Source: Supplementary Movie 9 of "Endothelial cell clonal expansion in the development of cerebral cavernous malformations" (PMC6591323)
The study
The authors study cerebral cavernous malformation, a disease of brain blood vessels caused by loss of one of three CCM genes. They use mice in which Ccm3 is deleted in endothelial cells, and cultured endothelial cells with or without Ccm3, to ask how lesions arise and how mutant and normal cells affect each other.

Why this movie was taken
It is part of the in vitro work on contact between the two cell types. Immortalised mouse lung endothelial cells, Ccm3+/+ (wild type, LifeAct-EGFP, green) and Ccm3-/- (no Ccm3, LifeAct-mCherry, red), were mixed 1:1 as single cells and plated together under standard conditions. LifeAct labels filamentous actin, so colour shows genotype. Filming began when the cells reached confluency. Two panels show two levels of the culture, labelled Bottom level (left) and Upper level (right). The printed clock is days:hours:minutes:seconds.milliseconds and runs from 0 to about 2 days (48.4 h); 374 frames, so about 8 min apart if evenly spaced. Scale bar 500 µm.

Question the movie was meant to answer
How do the Ccm3+/+ and Ccm3-/- cells arrange themselves and move, at each level, when grown together?

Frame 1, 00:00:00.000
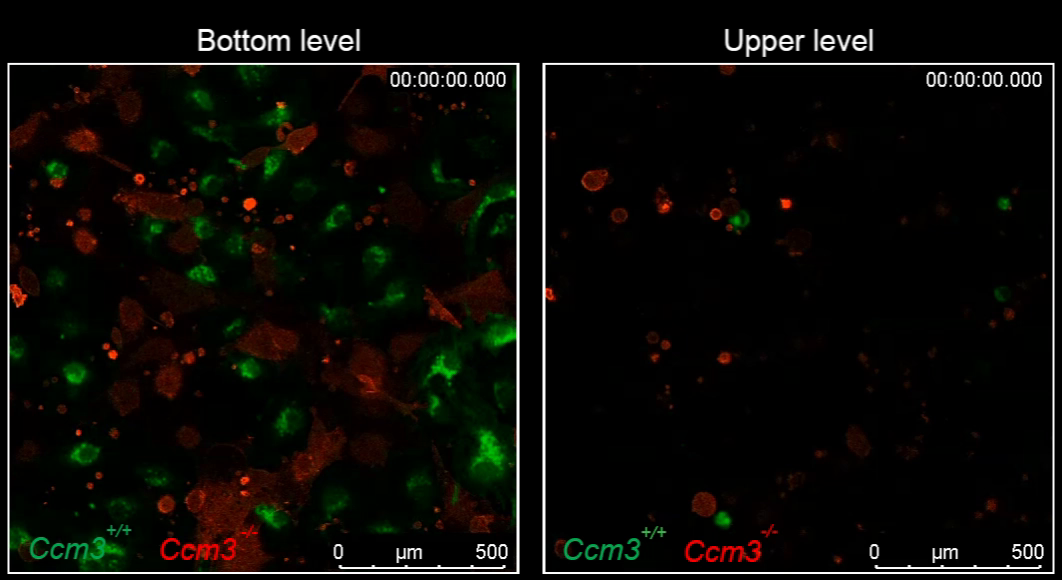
Endothelial cells line blood vessels as a single flat sheet, held to the substrate by integrin adhesions and to each other by VE-cadherin junctions anchored to actin; at confluency, healthy endothelium normally slows its migration and division. CCM3 is an adaptor that works with CCM1 and CCM2 and with GCKIII kinases. In other work, its loss raises MEKK3-KLF2/4 and Rho-ROCK signalling, weakens junctions and shifts cells toward a mesenchymal-like state. The co-culture asks whether cells with and without CCM3 stay intermingled in one layer, or sort, migrate differently and leave the plane.

At the start, the two genotypes are still interspersed, as expected after plating a single-cell mix, with only small same-type groups, such as a mutant patch near the lower edge and wild-type clusters at one side. Most attached cells lie at the bottom level. Many mutant cells are broad and spread, while some are spindle-shaped with long, thin processes; wild-type LifeAct is concentrated in compact patches. The dark gaps need not be bare, because thin lamellae may be too dim to detect. The upper level holds only scattered, mostly rounded bodies of both genotypes, more of them mutant, probably poorly attached, dividing or dying cells. No organised second layer exists yet.

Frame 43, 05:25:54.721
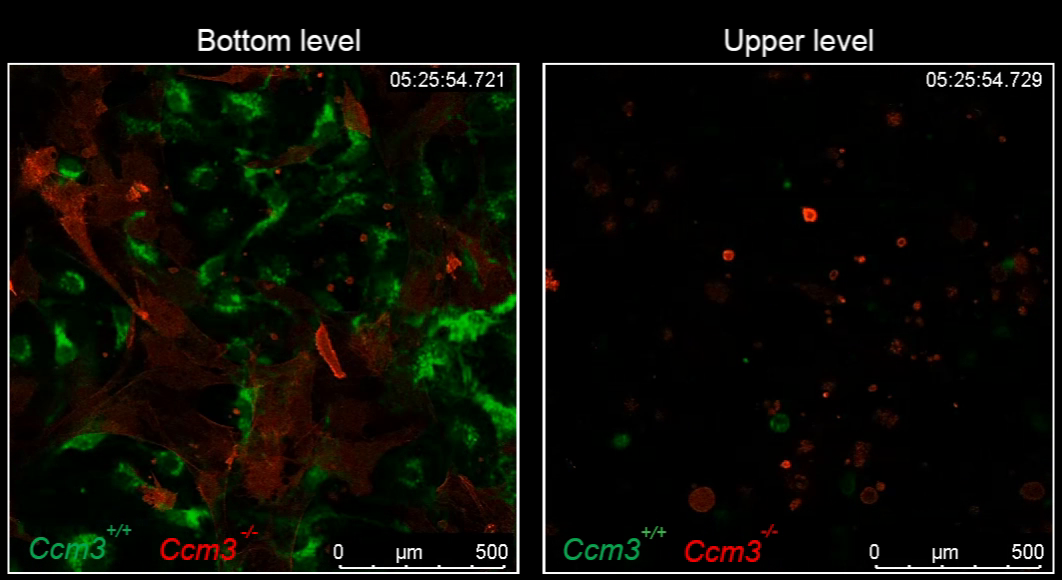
Over about five and a half hours, mutant cells have moved from scattered individuals toward a connected, same-genotype network at the bottom level. By roughly 2.7 h, mutant cells in the lower centre had spread toward and met one another, and the joined patch then widened. This is too fast for division to be the main cause, so spreading, migration and mutant-mutant contact probably dominate. Fine actin fibres and sharp actin-rich margins suggest contractile tension, which would fit the raised Rho-ROCK activity known from other work, though LifeAct does not measure force.

Wild-type cells remain between the mutant strands, many now elongated, some lying along mutant borders. Sorting is thus partial, and whether mutants repel wild-type cells or simply prefer each other cannot be told yet. One actin-rich spindle-shaped mutant cell keeps reshaping and turning beside or over the spread sheet.

The upper level gains more small, mostly mutant rounded bodies, probably loosely attached or dying, but still no second layer.

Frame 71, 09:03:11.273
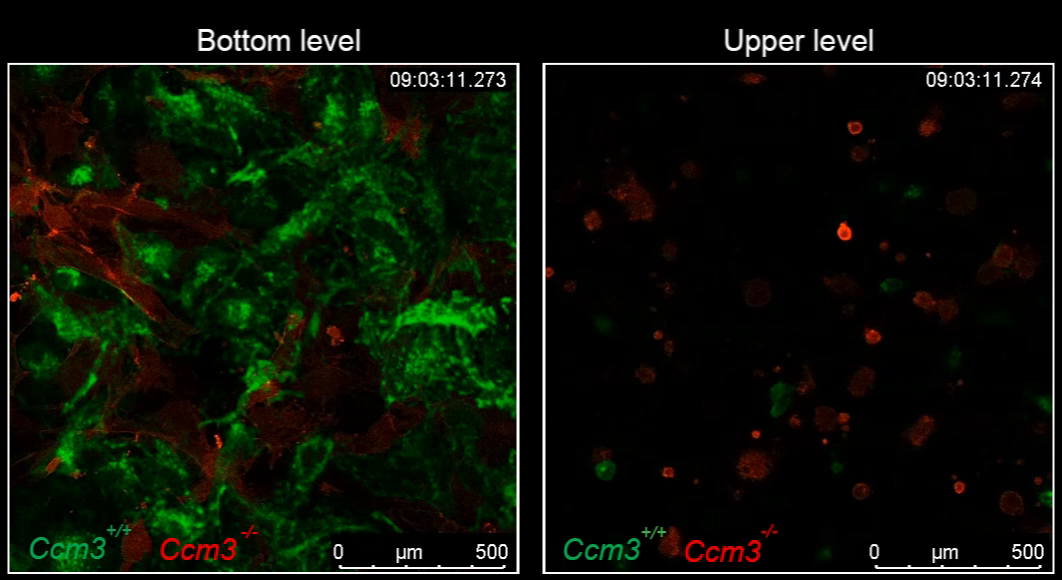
Wild-type cells now occupy much more of the bottom level, and the mutant network is giving way. From about 7 h, wild-type LifeAct changes from compact patches and rings around nuclei to broad fields of fibres and puncta, filling many of the earlier dark gaps. This is too fast and widespread for division alone; probably the cells are flattening, extending lamellae and building basal actin at adhesions, although a small focus shift toward the substrate would also expose such actin.

The joined mutant sheet in the lower centre dims and breaks into patches as wild-type cells appear between and along them, so the earlier trend toward a mutant network was not lasting. Wild-type cells may be undercutting or displacing mutants. On one side, mutants instead lengthen into roughly parallel strands, extending between wild-type cells.

The actin-rich spindle-shaped mutant shortens from about 8.3 h and rounds up: by 8.9 h a bright compact body stands at the same place in the upper level, with an irregular remnant still below. This cell is therefore letting go of the substrate, whether to divide, die or migrate. Larger, ragged-edged mutant bodies also join the upper level, but they remain separate, without a second layer.

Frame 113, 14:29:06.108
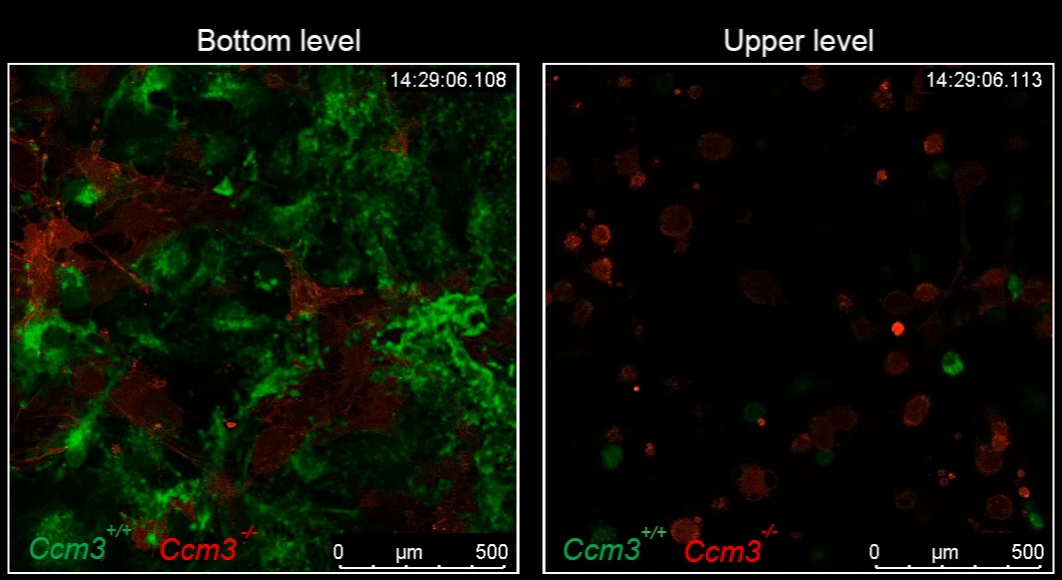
The two genotypes now hold separate, shifting territories in the bottom layer, and neither is displacing the other overall. The mutants' loss of ground in the lower centre was temporary: from about 11 h they spread and rejoin into a broad patch there, while the wild-type strand along its edge thins and becomes patchy. Spreading and migration probably explain this better than division.

The parallel mutant strands at one side do not persist either. They widen into a branched sheet, leaving thin, actin-rich tethers that look like retraction fibres, and the sheet bends around single wild-type cells instead of excluding them. Another mutant, at the centre, changes from a compact column to a pointed, multi-armed cell. Such continual reshaping suggests rapid adhesion turnover and contractility.

Wild-type actin on the opposite side becomes a dense mesh of puncta and ruffle-like folds, probably adhesion sites and overlapping lamellae.

Upper-level mutant bodies become larger rather than much more numerous, and one trails a long process, so some are probably living cells. The mutant that rounded up at 9 h does the opposite: it stays a bright sphere and shrinks, without dividing or re-spreading. The upper bodies still form no layer.

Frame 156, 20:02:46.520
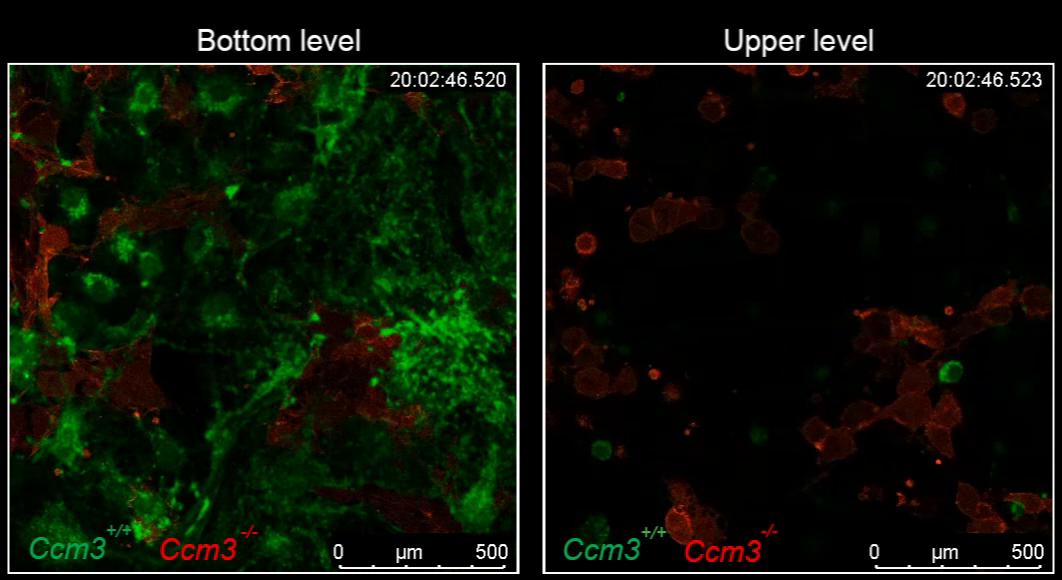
Mutant cells are now assembling above the basal layer, so many upper bodies were viable, although not all. The mutant that left the substrate at 9 h breaks into small pieces by about 15.7 h, probably dying rather than joining. From about 17 h, by contrast, separate rounded mutants on one side flatten, put out processes and join into a branched cluster that persists to 20 h; a smaller chain forms last. Both lie largely over mutant patches at the bottom level, so mutants probably adhere to one another and pile up, with cells joining from above or climbing from below. Taller mutant sheets reaching the upper plane could look similar. Wild-type cells there remain few and rounded, one lodged beside the cluster.

Below, mutant territories draw in. The sheet at one side narrows gradually into a strand, and between 19 and 20 h its link to the neighbouring mutant column is lost, probably through contraction and detachment. Wild-type cells now occupy much of that area, but a dark cleft with almost no actin signal lies beside the mutant column from about 18 h. The central multi-armed mutant merges into the lower-central patch, which stays compact, with elongated wild-type cells aligned along one edge.

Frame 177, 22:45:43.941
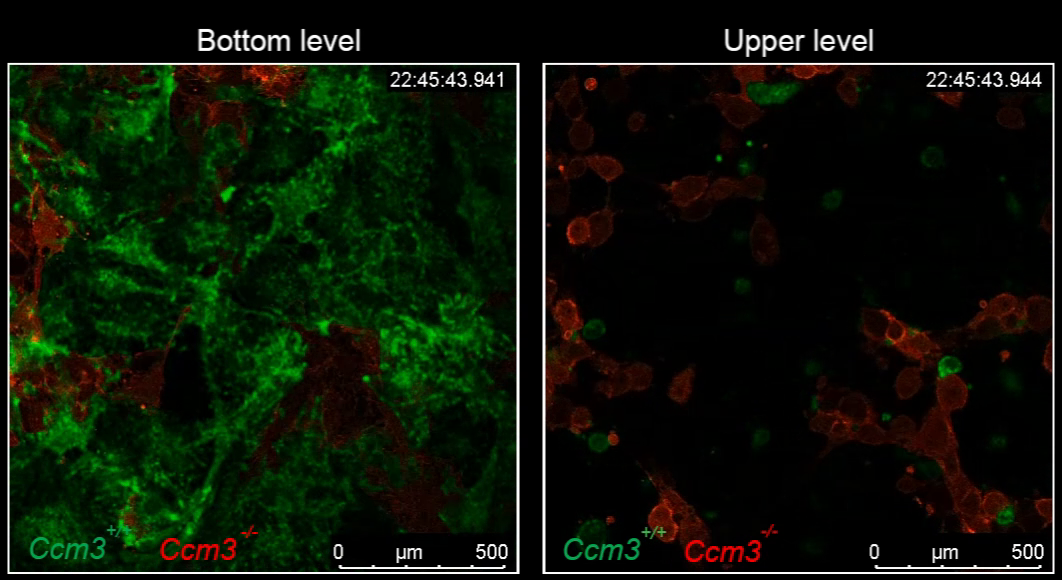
Wild-type cells now claim most of the basal plane where the mutant strand ran, while mutants persist directly above it. From about 20.5 h the strand shortens and dims, leaving thin remnants by 22 h, and a process sent toward it by the neighbouring mutant column also retracts. The upper-level mutant chain over the same place survives, shifted slightly, above wild-type actin. Wild-type lamellae have therefore probably undercut mutants that lost their substrate adhesions, although mutants may have let go first.

Wild-type cells are also dividing despite confluency. One rises into the upper level at 20.6 h and becomes two bodies by 21.0 h, which sink back. Another looks star-shaped at 22.2 h because it is rounding up while its long arms stay anchored, probably as retraction fibres; by 22.6 h it has split into two cells that re-spread into the basal mesh. Some rounded wild-type bodies above are thus mitotic basal cells, not cells leaving the layer.

Mutants are not simply excluded: some spread in from the top edge, and the lower-central patch sends out diverging arms. Above that patch, the cluster draws out a branch that joins mutants farther down. A thin process reaching from it toward another mutant group at about 20.8 h retracts by 22 h, an early, failed link.

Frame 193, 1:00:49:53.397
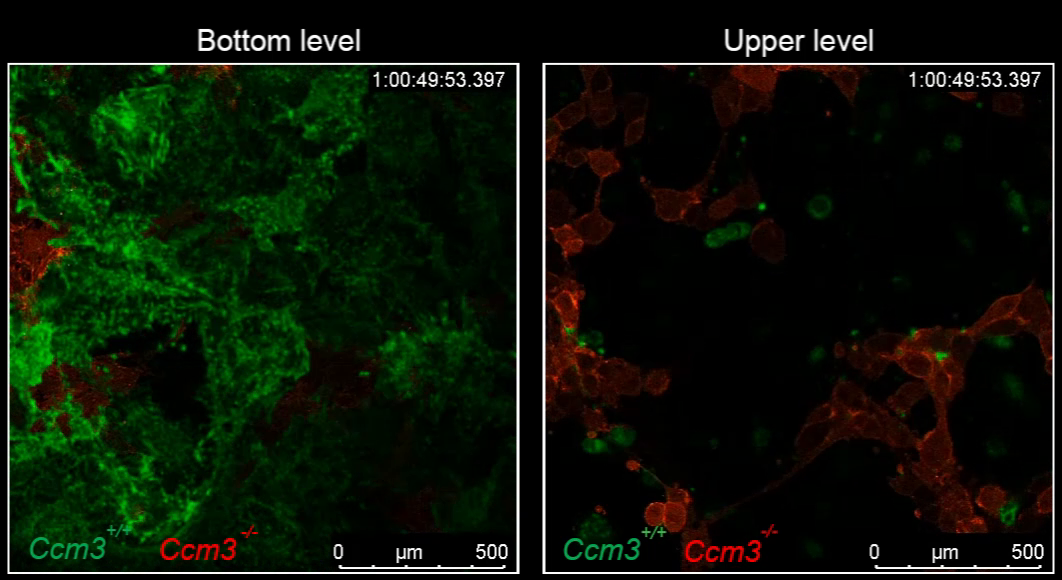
Mutant cells are linking into a branched network above the wild-type layer while losing most of their basal footholds. In the upper level, the chain reaching in from one side merges with the cluster over the lower-central patch. From about 24 h, that cluster again sends a thin process toward a separate rounded mutant group, nearly or fully bridging the gap by 24.8 h. Other upper mutants are also joined by fine tethers. Such reach suggests migration and mutant-mutant adhesion, not simply passive piling.

Both genotypes divide. Two wild-type cells beside the side chain round up and become pairs, one by 23.6 h and one by 24.8 h, and a round mutant in the separate group appears as two small spheres at 24.8 h. Division therefore adds cells both to the sheet and to the upper groups.

Below, the mutants that spread in from the top edge mostly fade by 23.4 h, and the lower-central patch loses its diverging arms. Wild-type cells fill much of this ground. One builds thick, parallel actin bundles, probably stress fibres anchored at strong adhesions.

Exclusion remains incomplete: faint mutant patches reappear late among the wild-type cells, close to the upper chain, perhaps re-attaching. The cell-poor cleft also extends beside a retracting mutant process.

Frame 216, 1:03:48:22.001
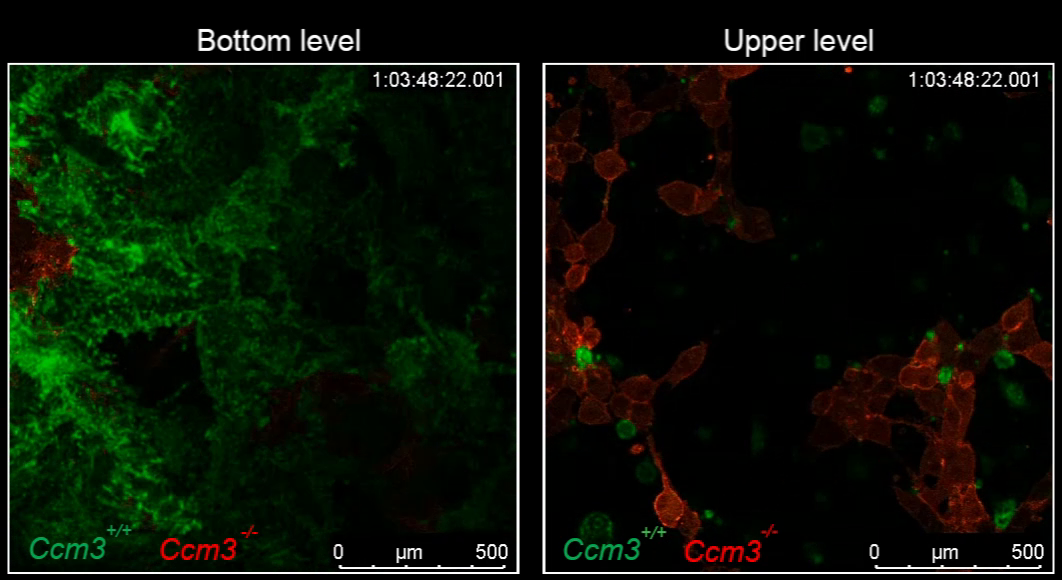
Mutant cells keep withdrawing from the substrate while rearranging their contacts above it. In the upper level, the thin process reaching from the lower-central cluster toward the rounded mutant group still spans most or all of the gap at about 25.9 h, then retracts by 26.8 h as the cluster compacts. Meanwhile, from about 26.4 h, that group becomes firmly tethered to the mutant chain at the side, and a spindle-shaped mutant there extends into open space. Probably contractility breaks weak links while new adhesions form elsewhere. Actin-rich wild-type cells or fragments now sit within the cords, so they are not purely mutant.

Below, the faint mutant patches that seemed to re-attach vanish by about 26 h. Mutants beside the cell-poor gap also fade, enlarging it to about 42,000 µm², and wild-type cells do not promptly cover the vacated ground. Here, mutants probably let go first rather than being undercut. Two mutant footholds persist: a spiky-bordered patch at the side and a dim, shrinking patch under the lower-central cluster.

The wild-type sheet itself opens two smaller holes by 26-27 h, so it too is under strain or rearranging. One of its cells still divides, at about 25.5 h, while the cell with thick actin bundles narrows and becomes compact, so those bundles did not mark a lasting hold.

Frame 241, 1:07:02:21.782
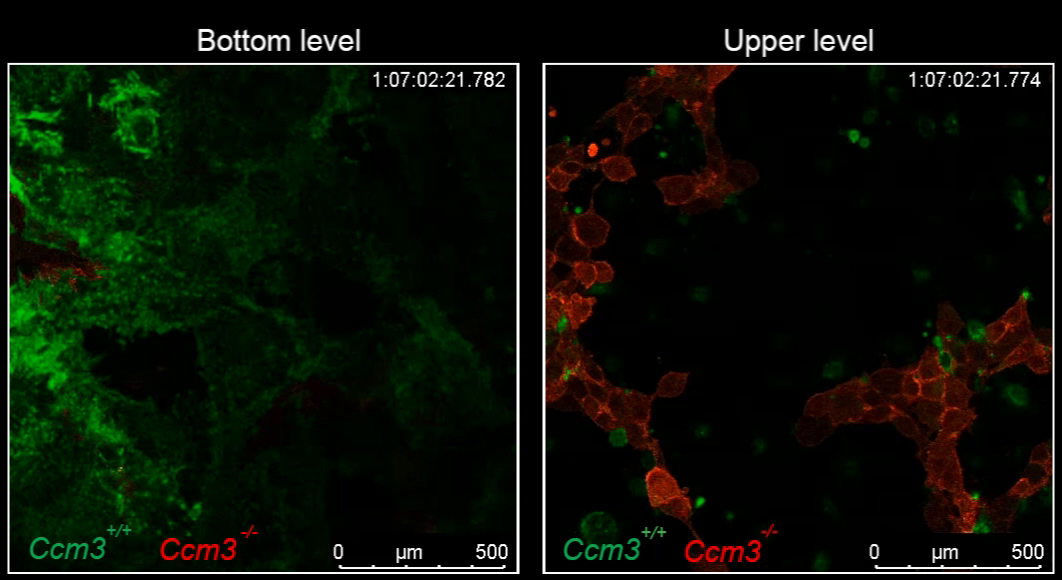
Mutant cells in the upper level are consolidating their loose network into thicker, multicellular cords. In the lower-central cluster, the opening between two branches closes by about 29.5 h, and the cells pack edge to edge with sharp actin-rich borders, while a blunt arm of several cells lengthens toward the side chain without reaching it. Strong mutant-mutant adhesion and cortical tension would explain this. Along that chain, the extended spindle-shaped mutant pulls back into a compact body. The wild-type cells among them stay small, some at cord edges and some wedged inside.

Below, the brightest mutant patch narrows to a wedge with actin concentrated at its spiky tip, as wild-type actin closes in along its borders; the dim patch under the lower-central cluster shrinks by about half. Wild-type basal fibres largely give way to puncta and faint border-like cables, perhaps adhesion remodelling and junction formation, although general dimming makes a focus shift or bleaching possible. One wild-type cell instead assembles new thick bundles, and another, away from the cords, rises and splits into two at about 28.7 h, so the sheet keeps proliferating. The main cell-poor gap stays open, so vacated substrate alone does not trigger rapid wild-type filling.

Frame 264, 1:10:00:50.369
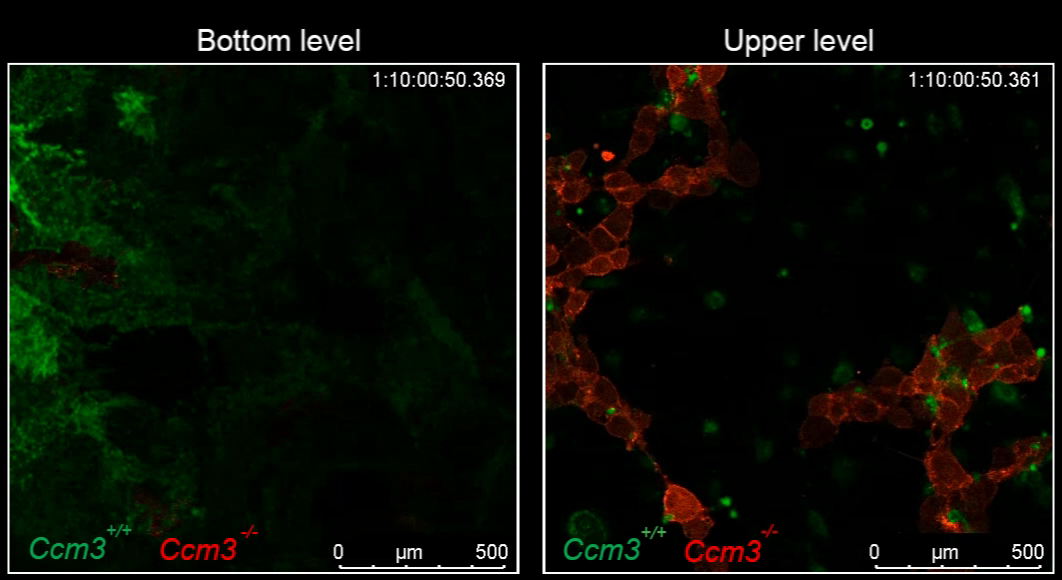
Mutant cells are joining their separate upper-level chains into a more continuous network while their basal footholds shrink to one. The side chain, previously tethered to the group near the top edge, becomes linked to it by cell bodies late in the interval, after about 33.5 h, closing a loop around an open space. The former spindle-shaped mutant is absorbed into the chain. Elsewhere, links thin: a lower neck of the central cluster narrows and the side chain's end cell hangs on a slender tether. Mutant-mutant adhesion and contractility probably gather cells into cords while stretching the links between them.

Below, the dim mutant patch under the central cluster all but disappears. The wedge is not simply being squeezed out, as its narrowing suggested. Its spiky tip spreads forward between wild-type cells until about 33 h, then draws back slightly as its base thins. Lying beneath the side chain, it may help anchor that chain. Another faint mutant patch appears lower down, possibly re-attaching.

A wild-type cell beside the side chain rises at about 32.5 h, splits into two by 33.2 h and sinks again, a division. The cell with new thick bundles shrinks to a star-like tuft. The cell-poor gap persists and widens slightly, though general dimming limits any reading of actin loss.

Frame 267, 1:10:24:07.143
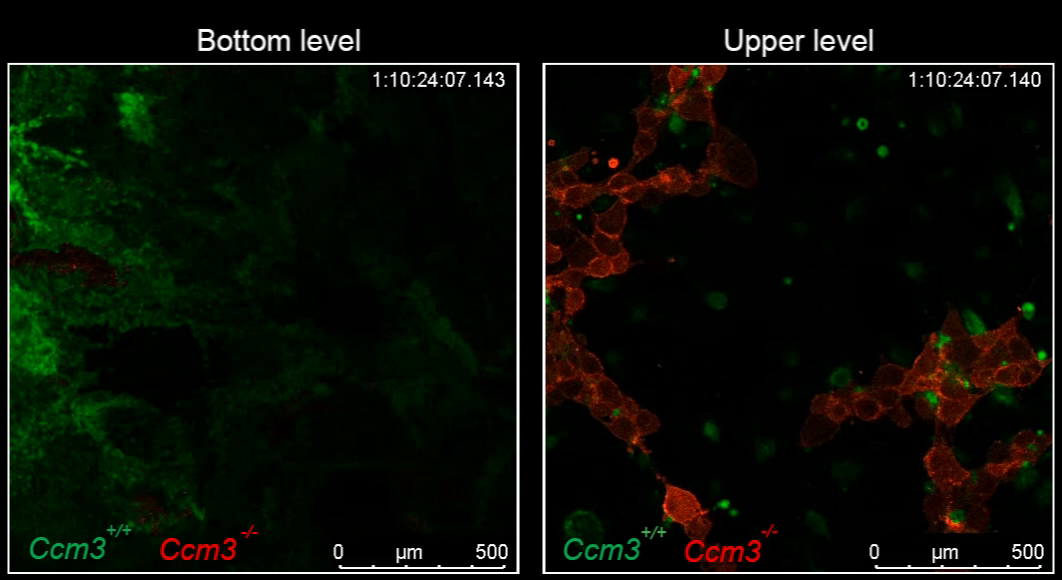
The two-level arrangement holds over these 23 minutes: mutant cords stay joined above, and wild-type cells dominate the substrate. Mutant-mutant contacts are therefore stable enough to outlast the continuing shape changes of individual cells.

Below the side chain, the mutant cell on the slender tether keeps its broad, compact body, while the tether itself breaks up into a row of faint beads and the chain's end cell still points toward it. The weak link is thus thinning without any visible pull on the cell's shape. Near the top edge, one mutant broadens into a dim lobe facing open space.

At the bottom level, the mutant wedge pushes its spiky tip slightly outward early on, then holds it, so the retraction noted before has not continued. Fine protrusions there probably keep probing and adhering between wild-type cells. The adjacent cell-poor gap stays open, with no clear wild-type advance.

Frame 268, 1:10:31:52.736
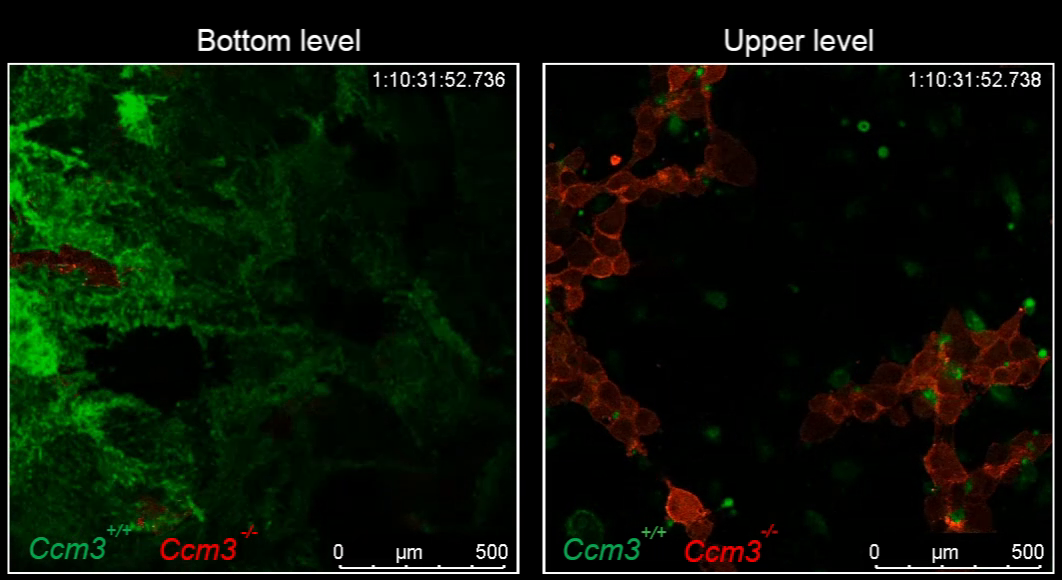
The basal layer probably changed little in these eight minutes. Wild-type LifeAct doubles in brightness across almost the whole bottom level at once, and the mutant wedge brightens with it while keeping its outline, so a focus or detection correction explains this better than sudden actin assembly.

The clearer view shows that wild-type cells still form a broad, nearly continuous basal sheet with a mesh of fibres and puncta. The earlier dimming, and part of the apparent shift from fibres to puncta, should therefore not be read as actin loss. The cell-poor gap stays dark while its wild-type margin sharpens into a ragged, actin-rich edge, so it is probably truly uncovered rather than spanned by dim lamellae. Fine mutant projections still reach between wild-type cells at the wedge's tip.

Above, the mutant cords hold. The mutant below the side chain keeps its size and shape, with a short point toward the chain; no continuous tether is now visible, so that weak link has become too thin to detect at this focus or has broken.

